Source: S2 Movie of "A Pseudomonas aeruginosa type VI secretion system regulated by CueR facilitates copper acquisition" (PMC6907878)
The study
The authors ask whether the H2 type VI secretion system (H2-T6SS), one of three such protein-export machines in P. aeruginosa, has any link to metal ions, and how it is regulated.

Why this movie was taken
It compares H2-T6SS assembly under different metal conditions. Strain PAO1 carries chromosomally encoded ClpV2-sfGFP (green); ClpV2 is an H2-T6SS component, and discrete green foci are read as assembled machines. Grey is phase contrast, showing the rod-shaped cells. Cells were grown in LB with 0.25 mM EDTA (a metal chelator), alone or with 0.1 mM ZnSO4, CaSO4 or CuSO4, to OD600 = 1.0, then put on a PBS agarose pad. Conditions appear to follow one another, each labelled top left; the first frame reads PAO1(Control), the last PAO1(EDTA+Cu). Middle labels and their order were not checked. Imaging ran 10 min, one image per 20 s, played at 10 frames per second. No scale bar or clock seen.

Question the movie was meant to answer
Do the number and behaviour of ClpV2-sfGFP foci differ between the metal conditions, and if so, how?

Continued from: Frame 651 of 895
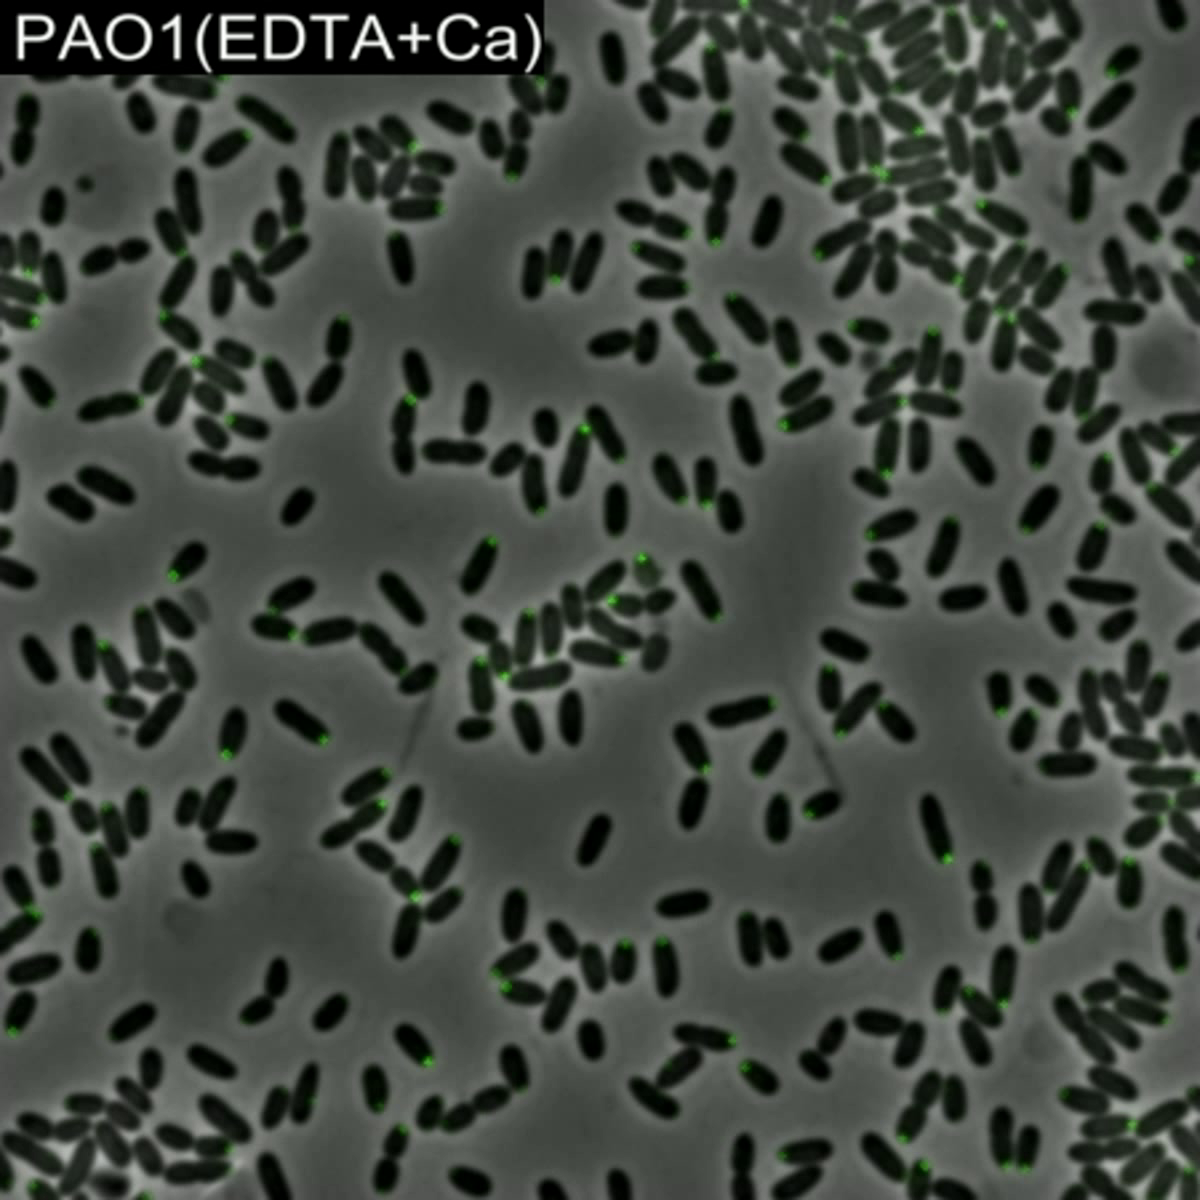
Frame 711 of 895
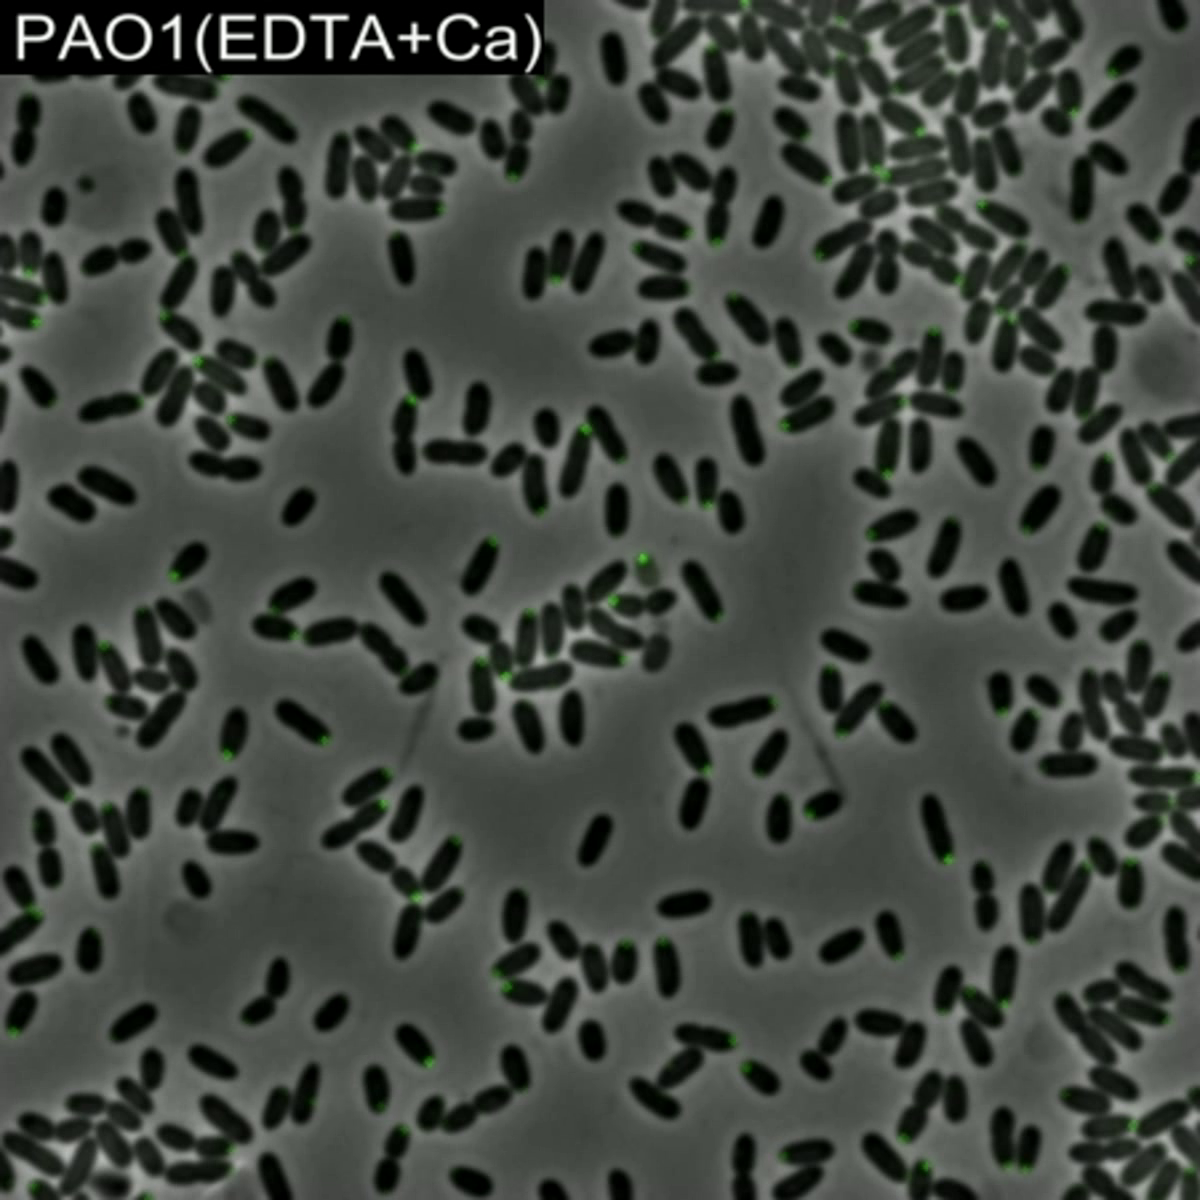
The calcium-supplemented cells keep H2 in the same state to about the end of their ten minutes. Rods with a polar ClpV2-sfGFP focus hold it at that pole, packed or isolated, and I see no convincing gain or loss. In one loose corner a rod pivots and its polar focus travels with it, so the cluster is tied to the cell pole. The signal dims further, as expected from bleaching. Calcium thus matches zinc: neither restores the control's idle state nor makes the foci turn over visibly.

One rod at the edge of the central cluster offers a clue about why foci persist. It has been paler than its neighbours since this field was first imaged, and in the last three minutes it pales further while rods beside it do not, so it is probably damaged and still losing cytoplasm. Yet it keeps one of the brightest foci at its end, which hardly dims while the others fade. If the rod is short of ATP, ClpV2 can stay clustered without active cycling, which fits parked sheaths or inert polar deposits better than repeated firing. A rod slowly tilting could also look paler, and one cell cannot speak for the rest.

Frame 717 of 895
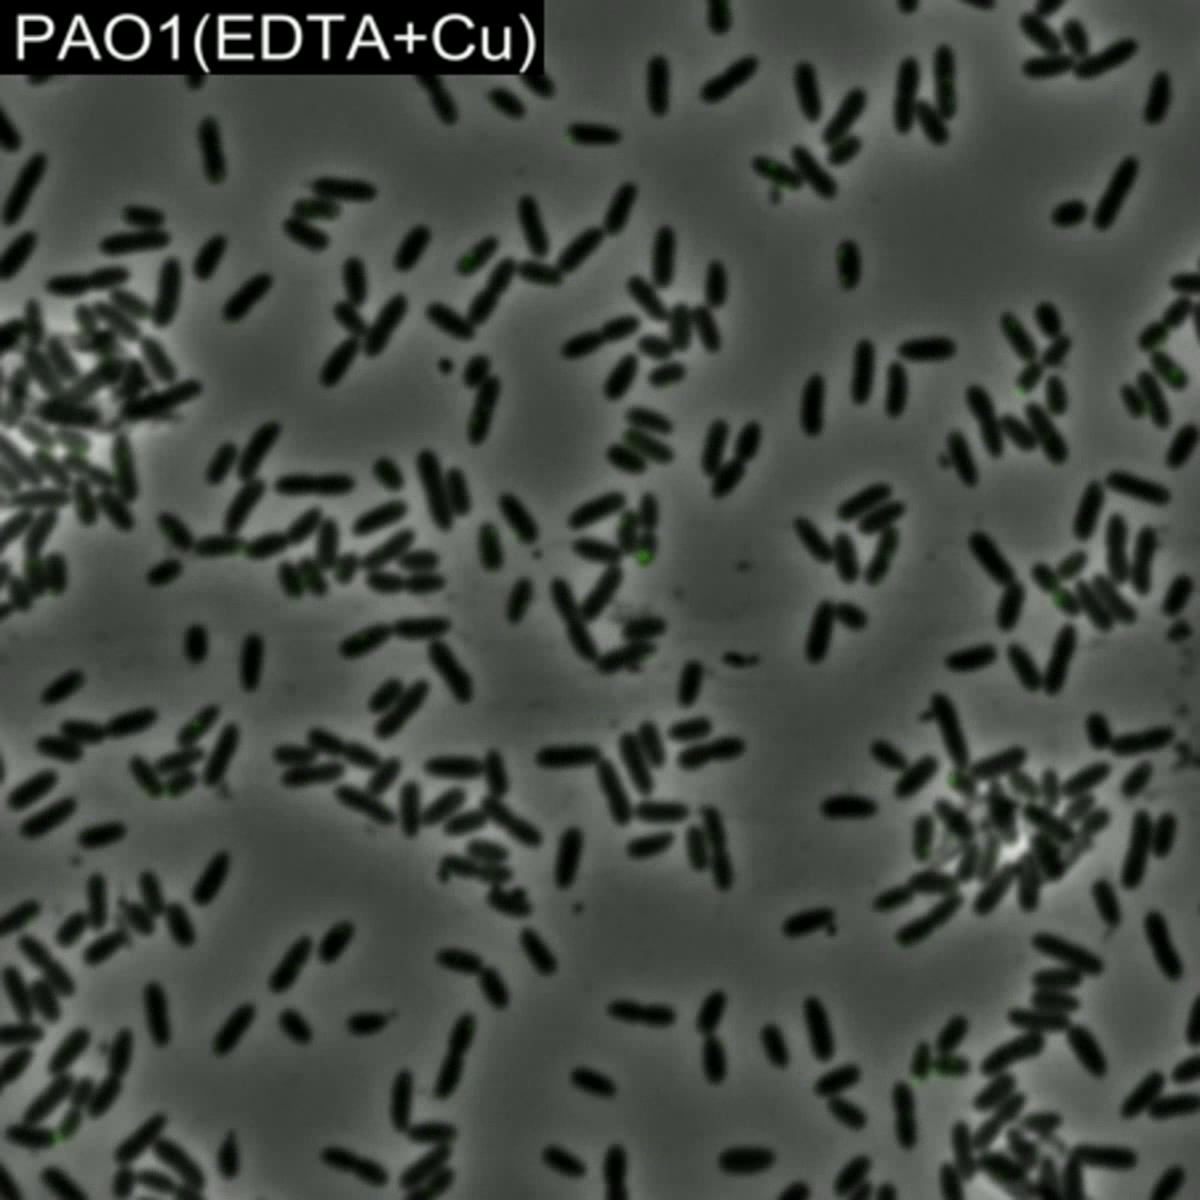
Cells grown with EDTA plus copper have H2 largely shut down, though not quite to the control's level. Counted the same way, only a few rods in a hundred carry a convincing ClpV2-sfGFP focus, including one bright spot in a small central cluster, while a good share of the others show weak, patchy signal that the control lacked. The diffuse glow inside the rods is low as well, so copper seems to leave less ClpV2 in the cell and not merely fewer assembled foci. Bleaching cannot explain this: this newly imaged field has fewer foci than even the faded calcium field. As before, it is a separate culture, so repression was set during growth.

Zinc at the same dose failed, so simply occupying EDTA is not enough. This shifts my iron-or-copper guess toward copper, although EDTA still exceeds it. Cells may take up enough copper before it is trapped, or reduce it to copper(I), which EDTA binds poorly. The copper(I) sensor CueR is a plausible regulator, but the movie does not test it.

Some dark fragments and irregular rods hint at stress or lysis. General copper toxicity remains an alternative, though most rods look intact.

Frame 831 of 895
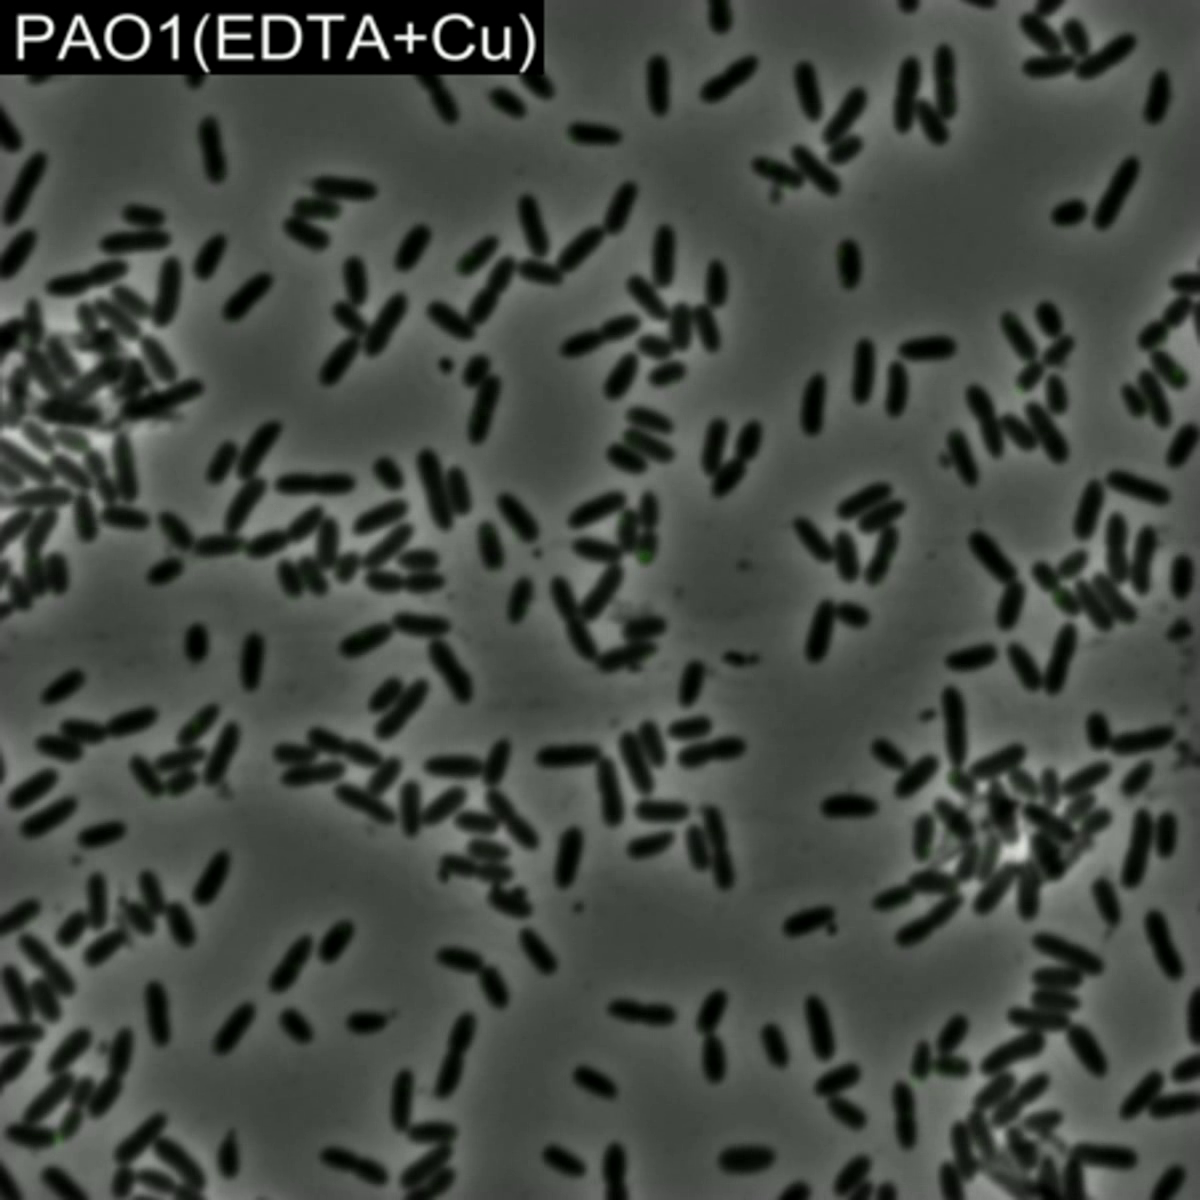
The copper-supplemented cells stay largely idle for H2: over roughly six minutes I see no convincing new ClpV2-sfGFP focus, so the few positive rods are not simply catching a population that takes turns assembling. The bright focus in the small central cluster keeps its position while dimming, and the weak glow elsewhere fades to near background, again consistent with bleaching. Copper therefore seems to reduce how many cells have foci without visibly making the brighter remaining ones less stable. Together with the low diffuse signal, that fits control of H2 component supply during growth better than faster sheath recycling, although signal just above background could hide brief events.

No rod clearly lyses, and the dark fragments were already present, so acute copper killing does not explain the low H2 state. Sublethal stress during growth remains possible; absence of growth on PBS is uninformative because every condition shows it. Several rods in and around the clusters shift: a long one at a cluster edge pivots at about two minutes, and at about five a joined pair slides outward from another group. These jumps probably come from piled rods slipping and settling on the pad, or from brief motility.

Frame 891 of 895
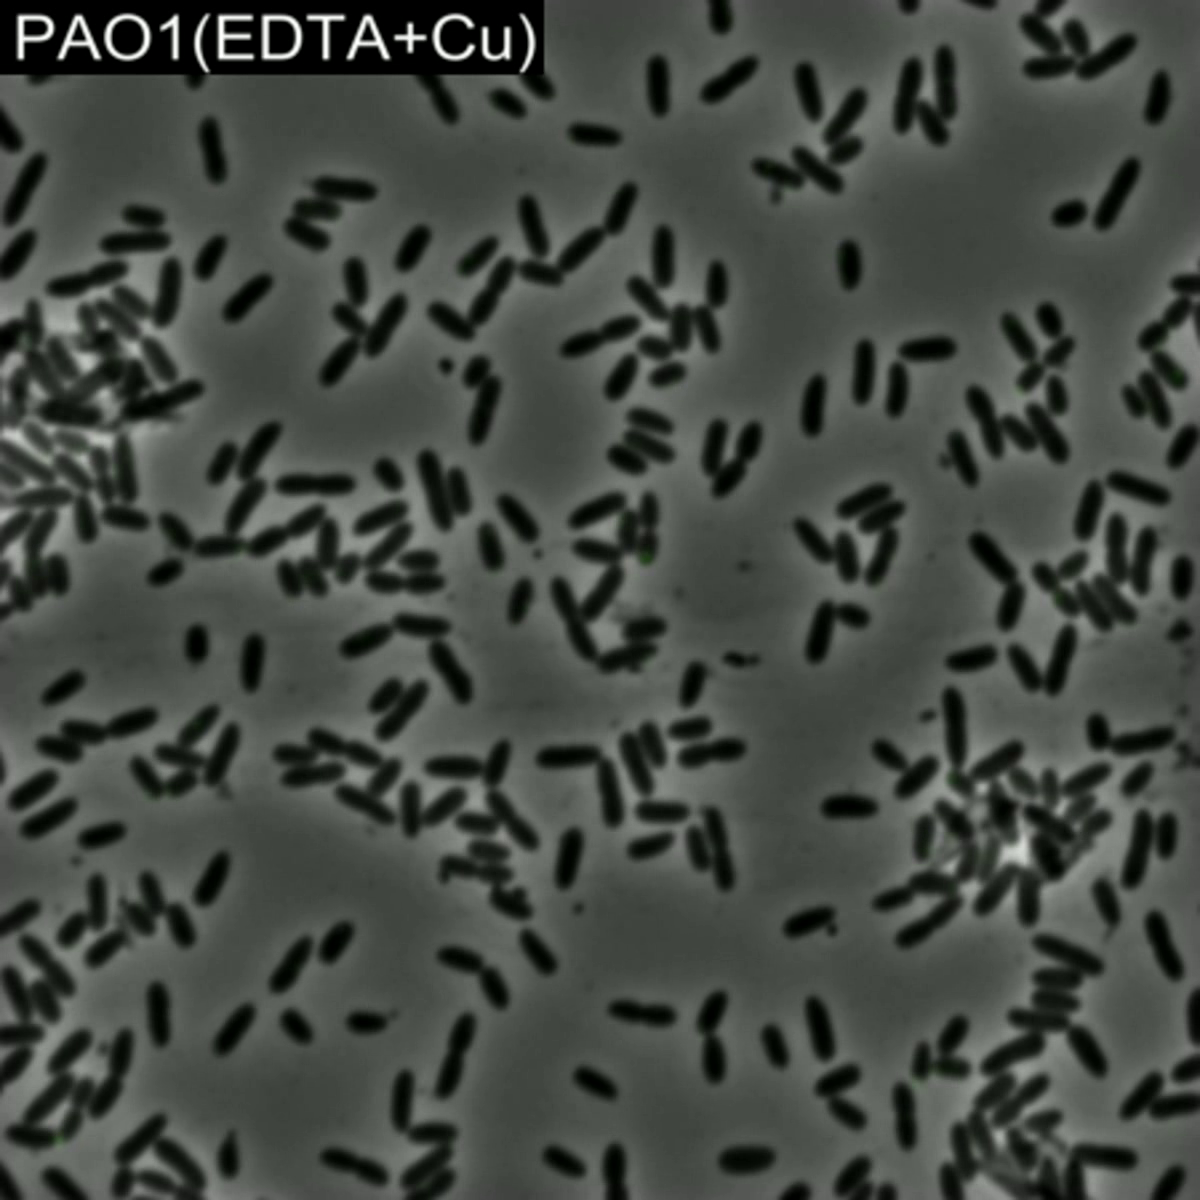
The copper-supplemented cells end their roughly ten minutes with H2 still largely idle. The bright ClpV2-sfGFP focus in the small central cluster stays in place, dimmer, while the weakest glows sink toward background. I see no convincing new focus and no new lysis, so bleaching remains the simplest reading.

Across the movie, metal supply during growth changes how many cells carry H2 foci, but not visibly how those foci behave: none found in the control, in half or more of the rods with EDTA alone and about half with zinc or calcium, and few again with copper, though faint signal there shows that the reversal is incomplete. Copper should not displace ferric iron from EDTA, so its effect points to copper itself rather than released iron. A copper-responsive repressor acting on H2 genes is a plausible mechanism, and CueR is one candidate, but this movie alone cannot name it: a regulator mutant and transcript measurements are the tests. With images 20 s apart, faster firing and recycling could still be missed.

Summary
The H2-T6SS is a contractile injection machine. In T6SSs generally, a sheath drives an effector-loaded tube out of the cell, and ClpV then recycles the contracted sheath, so ClpV2-sfGFP foci are read as assembled machines. Five separately grown populations were each followed for roughly ten minutes, so their differences were set during growth.

Control cells (frames 1–169) kept H2 idle, with no focus and no diffuse ClpV2 above background, even between tightly packed neighbours. In EDTA-grown cells (181–353), half to three-quarters of the rods carried a focus, usually one at a pole, over a raised diffuse glow. With added zinc (359–533) or calcium (539–711), about half still did. Copper (717–891) returned most cells to near idle, with few foci, weak patchy signal and little diffuse ClpV2.

Within each focus-bearing field, foci stayed at their poles from image to image and dimmed together to about half, probably by bleaching; a few barely dimmed. Rods barely grew on PBS. In the calcium field one rod lysed suddenly and another slowly paled. Probably EDTA withdraws copper that normally helps keep H2 repressed; this movie shows no regulator. In the paper's companion movie, cells lacking the copper sensor CueR carry foci in plain LB and restoring cueR largely removes them, so CueR is the leading candidate. H2 is reported to export the copper-binding protein azurin for copper uptake (cited in PMC9769707), which would give copper-starved cells a reason to switch it on.

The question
The number of foci differs clearly: none in the control (frames 1–169), half to three-quarters of rods in EDTA (181–353), about half in EDTA plus zinc (359–533) and EDTA plus calcium (539–711), and only a few in a hundred convincing ones in EDTA plus copper (717–891). Copper alone, of the three metals, largely but not completely reverses the EDTA effect. Behaviour does not visibly differ: foci persist at one pole, with no clear appearance, movement or abrupt loss. One weak focus in the zinc field brightened for some minutes and fell back.

The movie therefore answers the question partly: clearly for number, less fully for behaviour. The fractions come from one field per condition and depend on how faint a focus is counted, bleaching lowers late counts, few copper foci remain to compare, and turnover faster than 20 s could be missed.

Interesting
1. H2 foci persist at one pole for about ten minutes, including at the end of one rod that pales further as it is watched (frames 651–711). They could be slowly recycled sheaths or inert ClpV2 clusters. Another study of H2 left out foci lasting over two minutes when counting activity (PMC11323562), and in Burkholderia one ClpV stays polar without its machine (PMC6394029). In the companion movie, some foci in cells lacking CueR do shift within the cell from image to image, so this imaging can show moving foci. I am confident of the persistence, unsure of its cause. Label the sheath together with ClpV2, image every few seconds with and without a carbon source, and test sheath mutants.

2. Many EDTA-grown rods carry no focus, and most positive long or joined rods carry just one, nearly always toward an outer pole. Old-pole inheritance or uneven expression could explain this. I am confident of the heterogeneity and polarity, not their origin. Follow lineages on nutrient pads with an H2 promoter reporter.

3. The copper field contains dark fragments and irregular rods, though I saw no clear lysis. Copper stress during growth might contribute to low H2; my confidence is low. Measure growth and viability, titrate copper against EDTA, and check H2 transcripts in wild type and a *cueR* mutant with and without EDTA and copper.

